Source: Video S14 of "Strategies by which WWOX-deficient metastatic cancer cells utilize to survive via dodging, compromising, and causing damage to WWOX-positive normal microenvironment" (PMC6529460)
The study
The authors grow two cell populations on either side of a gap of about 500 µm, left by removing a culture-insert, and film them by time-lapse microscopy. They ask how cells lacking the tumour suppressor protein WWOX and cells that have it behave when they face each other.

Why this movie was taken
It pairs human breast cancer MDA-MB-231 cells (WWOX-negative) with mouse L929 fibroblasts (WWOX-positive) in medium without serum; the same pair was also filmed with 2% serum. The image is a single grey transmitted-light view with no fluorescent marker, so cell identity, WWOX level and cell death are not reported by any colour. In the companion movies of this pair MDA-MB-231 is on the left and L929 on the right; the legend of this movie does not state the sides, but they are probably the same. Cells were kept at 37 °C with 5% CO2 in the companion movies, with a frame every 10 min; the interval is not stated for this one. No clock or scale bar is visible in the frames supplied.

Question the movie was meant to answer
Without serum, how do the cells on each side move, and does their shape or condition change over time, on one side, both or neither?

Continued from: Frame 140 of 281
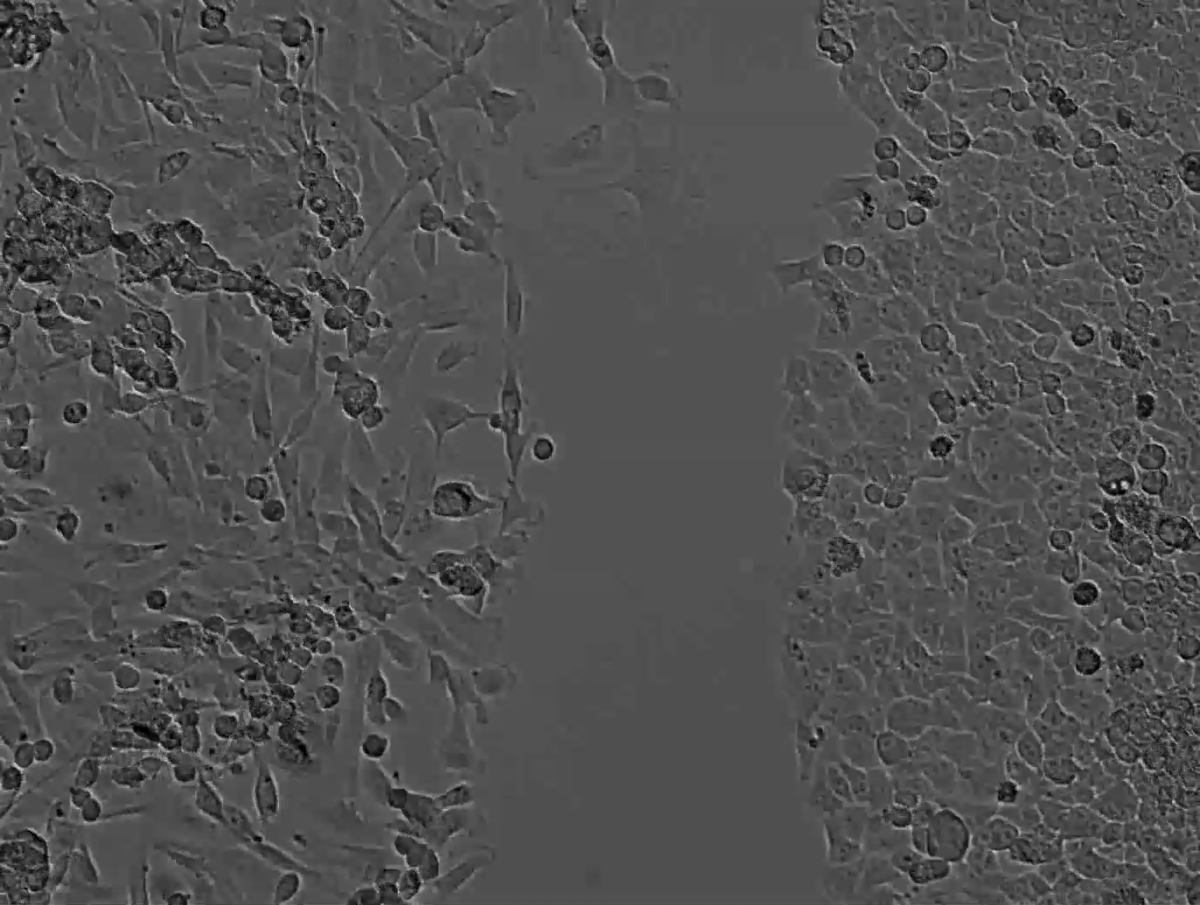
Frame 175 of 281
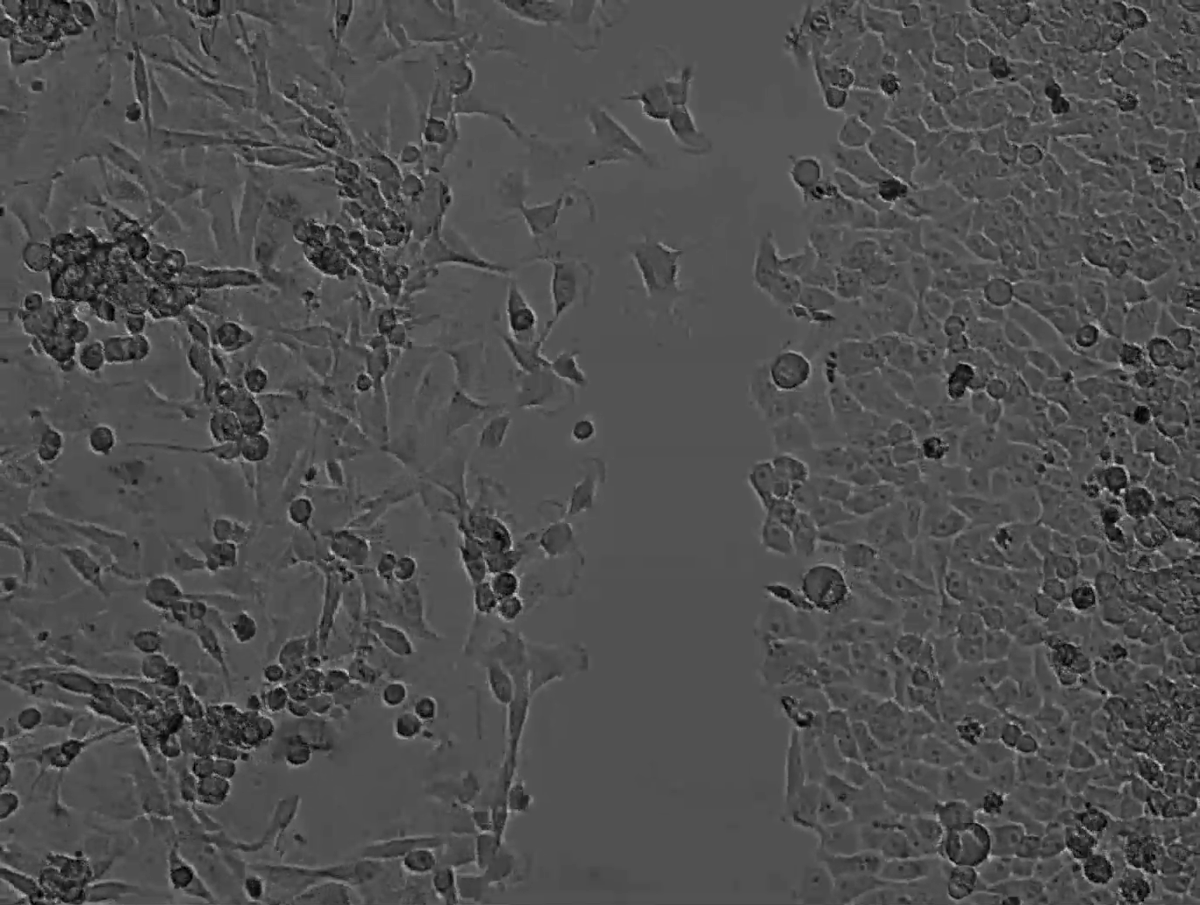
The left population gains ground faster in this interval, mainly at mid-front, so motility is not running down without serum. Mid-front and lower cells that lay along the margin spread new lamellae and move into the gap, and more followers enter near the top, singly or loosely linked. The detached leader contracts from a thin sheet into an angular body with fine processes and shifts mostly sideways along the gap, so it is still motile but gains little toward the opposite cells. The isolated round cell creeps forward a little without splitting.

Deeper on the left, the cord of round cells draws into a compact clump with a spindle tail while a neighbouring clump stretches into a chain, probably because crawling cells pull on weakly attached ones.

The right sheet also advances, least along its lower front, with contacts intact. Large round cells at its edge could be in mitosis or swelling. One very large sphere deeper in the sheet stays round through the whole interval, several hours if frames are 10 min apart, too long for an ordinary mitosis. Dark, shrunken cells there have risen again, from about ten to about fifteen strongly dark bodies in the same strip, so death is probably increasing although the sheet still looks continuous. The narrowed gap remains unbridged.

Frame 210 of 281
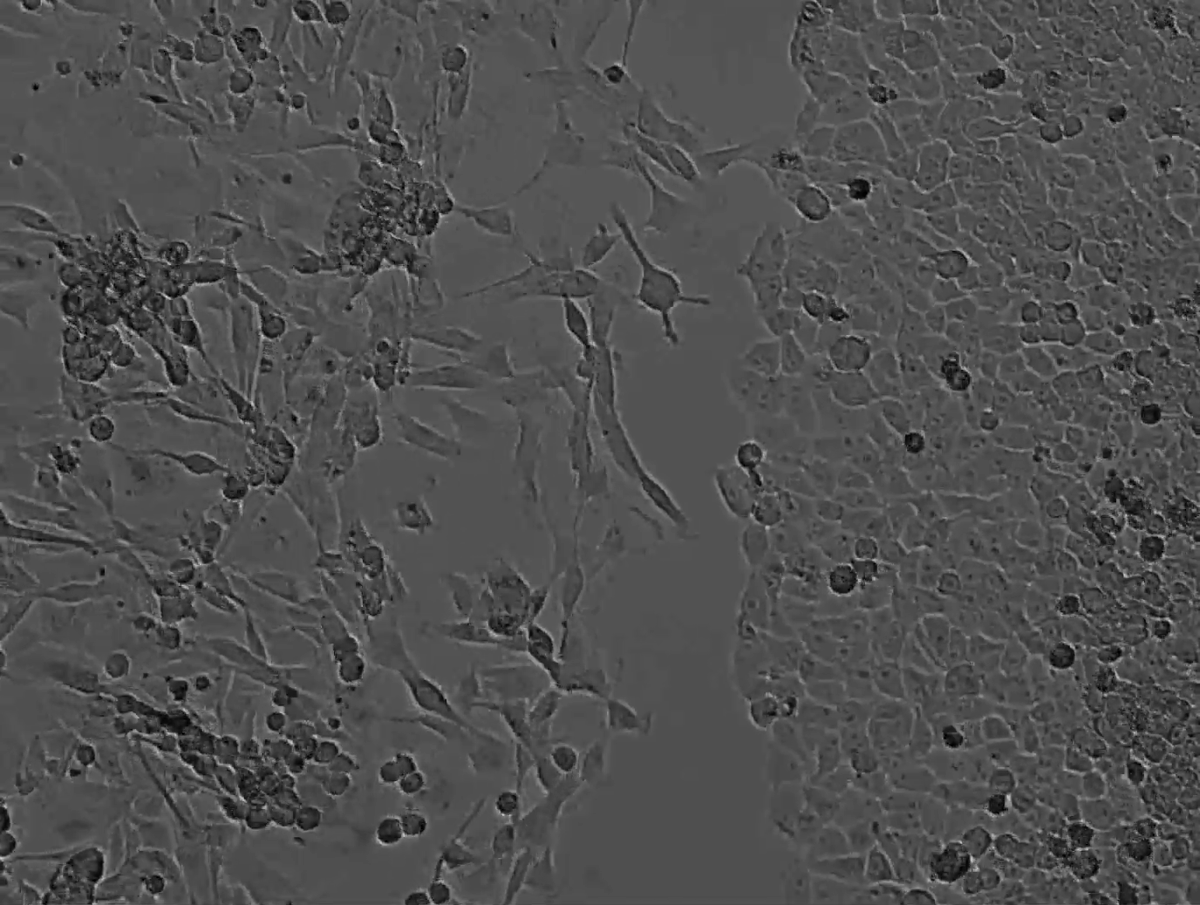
The left cells now carry their crawling almost across the gap, and in the upper part the populations make their first apparent contact, with the final reach coming from the right. A round cell at the upper right margin divides, and its outer daughter spreads into a fan, pushes a long flat process into the gap and meets a group of left spindles, so it is very probably a right-side cell. At mid-front, left cells stretch into long, aligned strands, probably following one another's contacts and polarity, and lower cells gain most ground. The detached leader keeps swapping processes but barely moves.

This advance leaves a thinner left layer: bare patches open behind the front, while several round clumps turn rough and granular, from blebbing, contraction or some death. The isolated round cell can no longer be distinguished from the arriving cells.

On the right, the large round edge cells split into smaller round cells, one into more than two, so they were in mitosis, not swelling. The very large sphere deeper in the sheet fares worse: it breaks up within about two frames, leaving dark fragments beside a paler round piece. In other cells a prolonged mitotic arrest ends either in escape without division or in death (PMC3006339), which could explain it. Another cell just behind the upper front blebs and shrinks to a dark body. The sheet still advances slowly with its contacts intact, and most dark cells lie well behind the front.

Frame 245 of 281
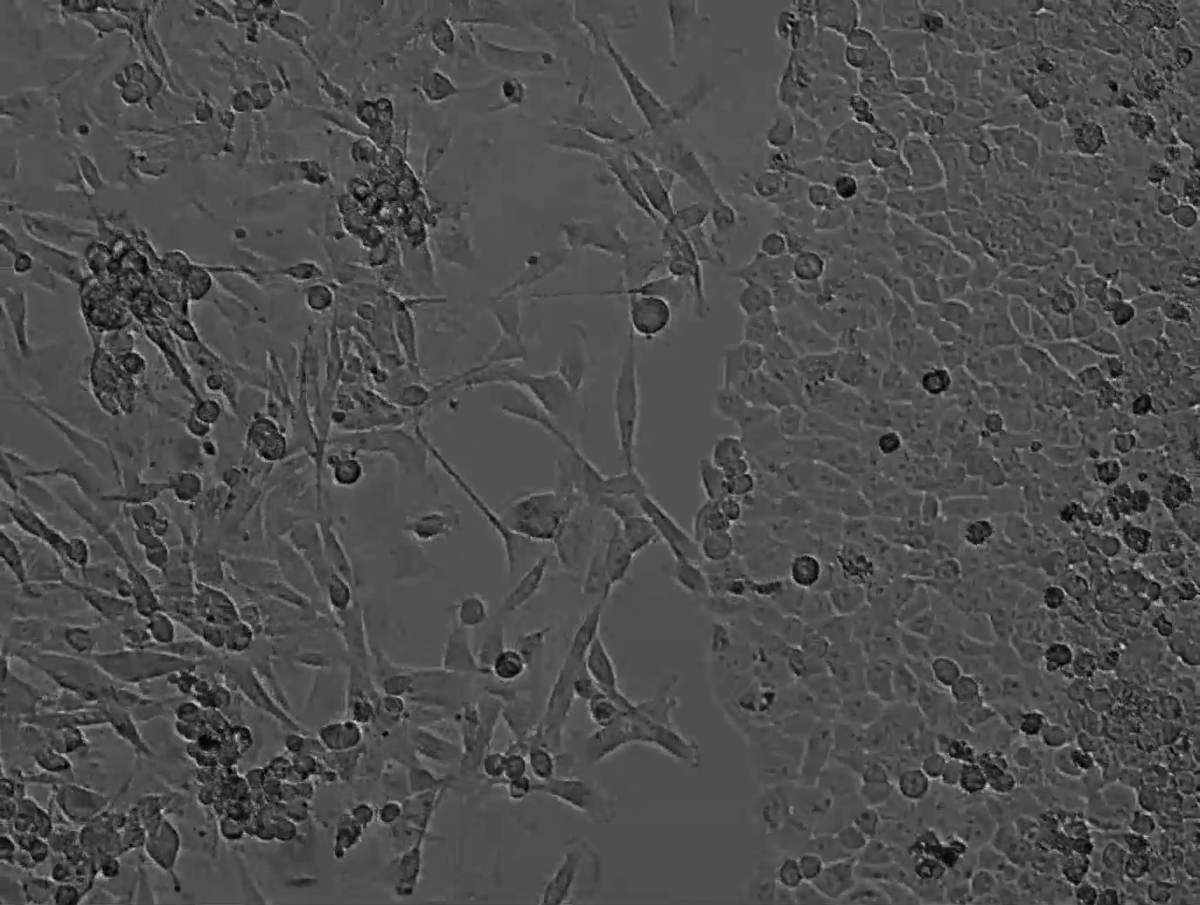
Contact between the populations is now made at several points but does not become merging. The upper bridge breaks when the right-side fan cell draws its process back to the margin, and left spindles end up lying obliquely beside it; lower down, a spindle briefly spans to the right edge and lets go again. Withdrawal after touch fits contact-induced retraction, though weak adhesion would do the same. At mid-front the outcome differs: a strand's tip comes up against the right sheet and stays there. Its long thin tail gives way, the tip cell shortens into a spindle still abutting the sheet, and other left cells then join it, so touching the right cells does not always repel.

The detached leader, still angular at first, soon pulls in its processes and stays round without splitting. It has probably lost adhesion or stalled in mitosis, though death is possible. By contrast, a large granular body near the left front rounds, spreads and rounds again, so roughness alone does not mark a dying cell.

The right sheet creeps forward with contacts mostly intact. Round pairs along its front, some seen to split, show continuing division. Dark, shrunken cells keep increasing, mostly deep in the sheet and in groups near its lower part. One irregular dark body lies at the new contact, too little to show contact-induced killing.

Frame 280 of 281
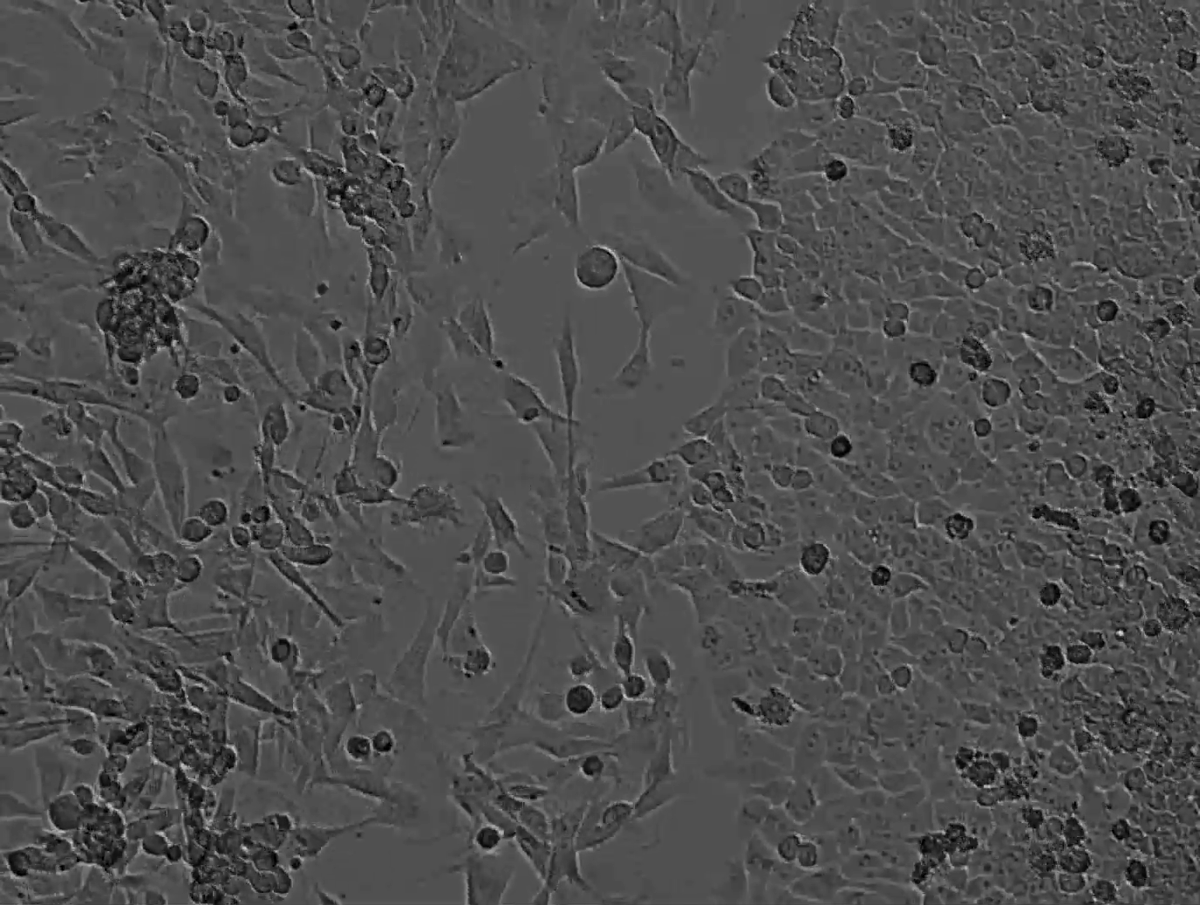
Contact between the populations becomes more lasting, but the gap stays only partly closed. In the upper part, the left spindles rejoin the right margin by mid-interval and their chain is still attached at the end, so contact does not always trigger quick retraction. At mid-front the link is remodelled: the oblique strand gives way to an upright one, while tapered cells at the right edge point into the gap. They may be fibroblasts loosening from the sheet or left cells that settled there; nothing here labels their origin. Lower down, left cells stretch a tip almost to the right sheet and then turn along it.

The former leader stays round, large and unsplit and drifts back from the right front, making normal mitosis unlikely; lost adhesion or mitotic arrest remain possible.

Behind the left front, spindles keep sliding past one another while one clump becomes darker and tighter, perhaps from contraction or some death. The right sheet advances little and remains cohesive, and round cells near its edge still split into pairs. Its load of dark, shrunken cells is now the heaviest of the movie, about twenty strongly dark bodies in the strip that first held two, mostly well behind the contacts. Such bodies may persist long after death, so the count shows accumulation, not a rate. Without serum, both populations remain largely motile and attached, but probable death builds up in the right sheet.

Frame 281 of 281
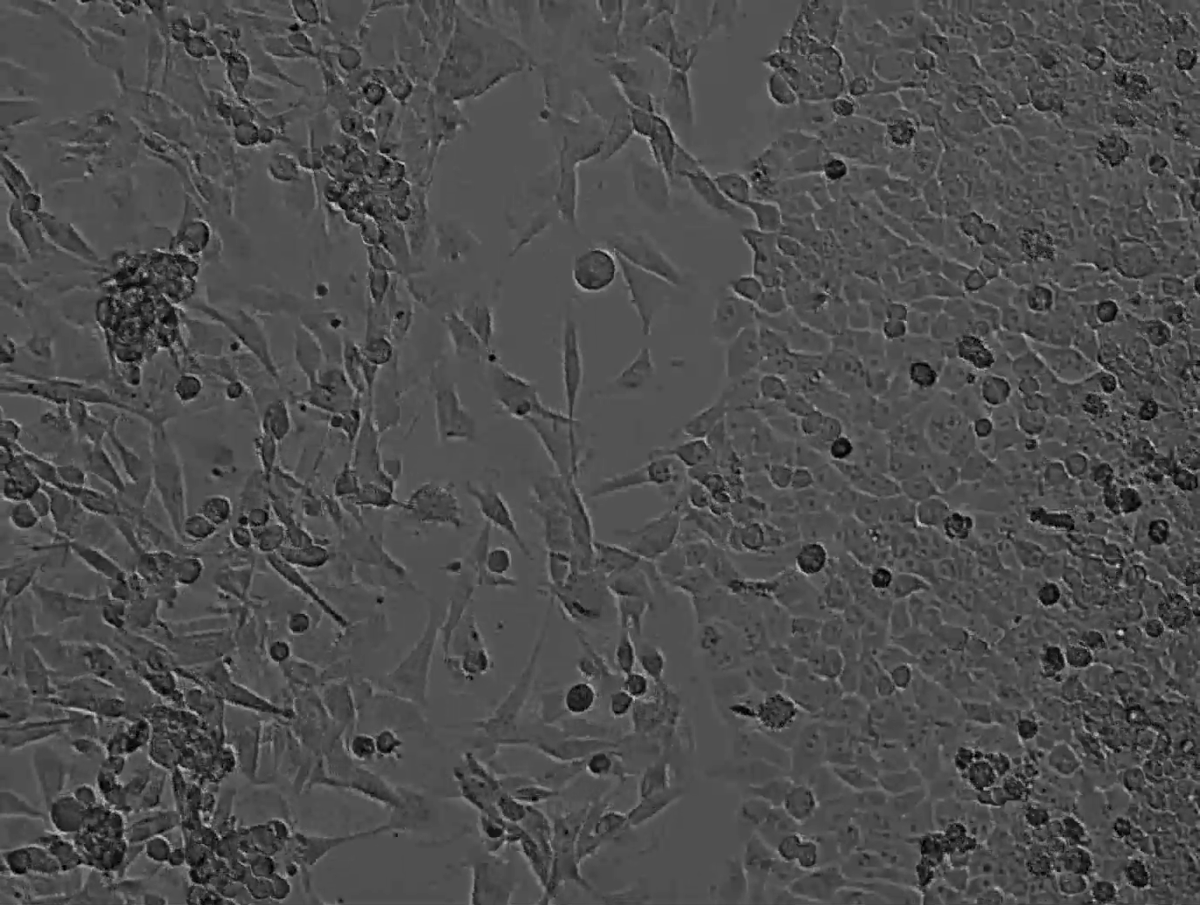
Over this last step the cells rearrange locally but neither front clearly advances. At mid-front, the left strand still reaches the right sheet, and its lower cell leans back toward an oblique line, so the link is being remodelled, not fixed. The upper bridge holds. The former leader stays round and unsplit, while the link between two flat cells beside it narrows, probably under contraction.

Behind the left front, a second round cell appears beside a single one as another, farther up, is lost from view. Loose cells shifting or drifting explain this as well as division does. One of a nearby round pair becomes irregular with small surface blebs, which could be early death or strong cortical contraction, while the ragged fan-shaped cell smooths its edge and stays spread.

The right sheet remains joined. Behind its lower front, one rough, dark body becomes more spiky and blebbed, the look of a cell coming apart, while many dark, shrunken cells deeper in the sheet stay as they were. The movie ends with individual crawling on the left, slower cohesive advance on the right, and the clearest signs of accumulating death inside the right sheet, without collapse of either side.

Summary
Crawling cells push out actin-driven lamellae, grip the substrate and pull their bodies forward. Here both populations did this without serum, but differently. From frames 1–3 the margins barely moved; by frame 38 bodies followed. If frames are 10 min apart, as in the companion movies, that is about 6 h, and the whole movie about 47 h. The left cells (probably MDA-MB-231) loosened into spindles and moved singly or in chains. Individual leaders recoiled, rounded or stalled (one detached by frame 108), yet the left front as a whole gained ground steadily, fastest between frames 139 and 175, and had covered roughly half the gap by frame 210 (35 h). The right cells (probably L929) advanced more slowly, by about a third of the gap, as a joined sheet that kept dividing. First contact came near frame 206, when a right-side daughter cell reached out to left spindles. It broke, but later contacts lasted longer. Dark, shrunken cells built up in the right sheet throughout, while both layers stayed attached and the gap closed only partly.

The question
Largely answered for movement and shape, partly for condition. Both sides moved: the left individually, with turns, recoils and later aligned strands (frames 73, 139, 210), and the right as a slower cohesive front. Shape changed mainly on the left, where cells lengthened, the layer opened up and round cells gathered into tight clumps. Condition changed most clearly on the right. In a fixed strip of that sheet, strongly dark bodies rose from about two at the start to nine by frame 115, fifteen by frame 171 and twenty late on, mostly well behind the front; some cells were seen to bleb or break up first. On the left, dark bodies roughly doubled by frame 115 and then levelled off, but clumping makes that count unreliable. The rise fits growing death among the probable L929 cells, without a clear concentration at contacts. The movie cannot confirm which line is on which side, prove apoptosis, isolate serum's effect without the paired movie, show that the left cells cause the deaths, or attribute differences to WWOX, since species and cell type also differ.

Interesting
First, dark cells accumulate in the right sheet before the populations touch and far from the contact line. Crowding, lack of serum or a diffusible signal from the left cells could each explain this, and dead bodies may simply persist. I am confident of the rise, not of its cause. Live caspase and membrane-integrity dyes, with right cells facing an empty gap or their own kind in the same medium, would separate these.

Second, the right sheet advances without obvious thinning although cells are lost. Division clearly contributes, with chromosome bars and equal pairs seen, but some mitoses go wrong: one large cell splits into three (frames 101–105), and another stays round for over 40 frames and then breaks up (frames 183–187). Failed mitosis may feed the death; confidence is low to moderate. A chromosome marker and nuclear tracking would test it.

Third, contact outcome varies. The right cell's first protrusion withdraws by about frame 222, whereas a mid-front left tip abuts the sheet from about frame 224 and stays. This could reflect who touches whom, weak adhesion between unlike cells, or contact guidance; confidence is low. Labelling each population and blocking cadherins or Eph receptors would help.

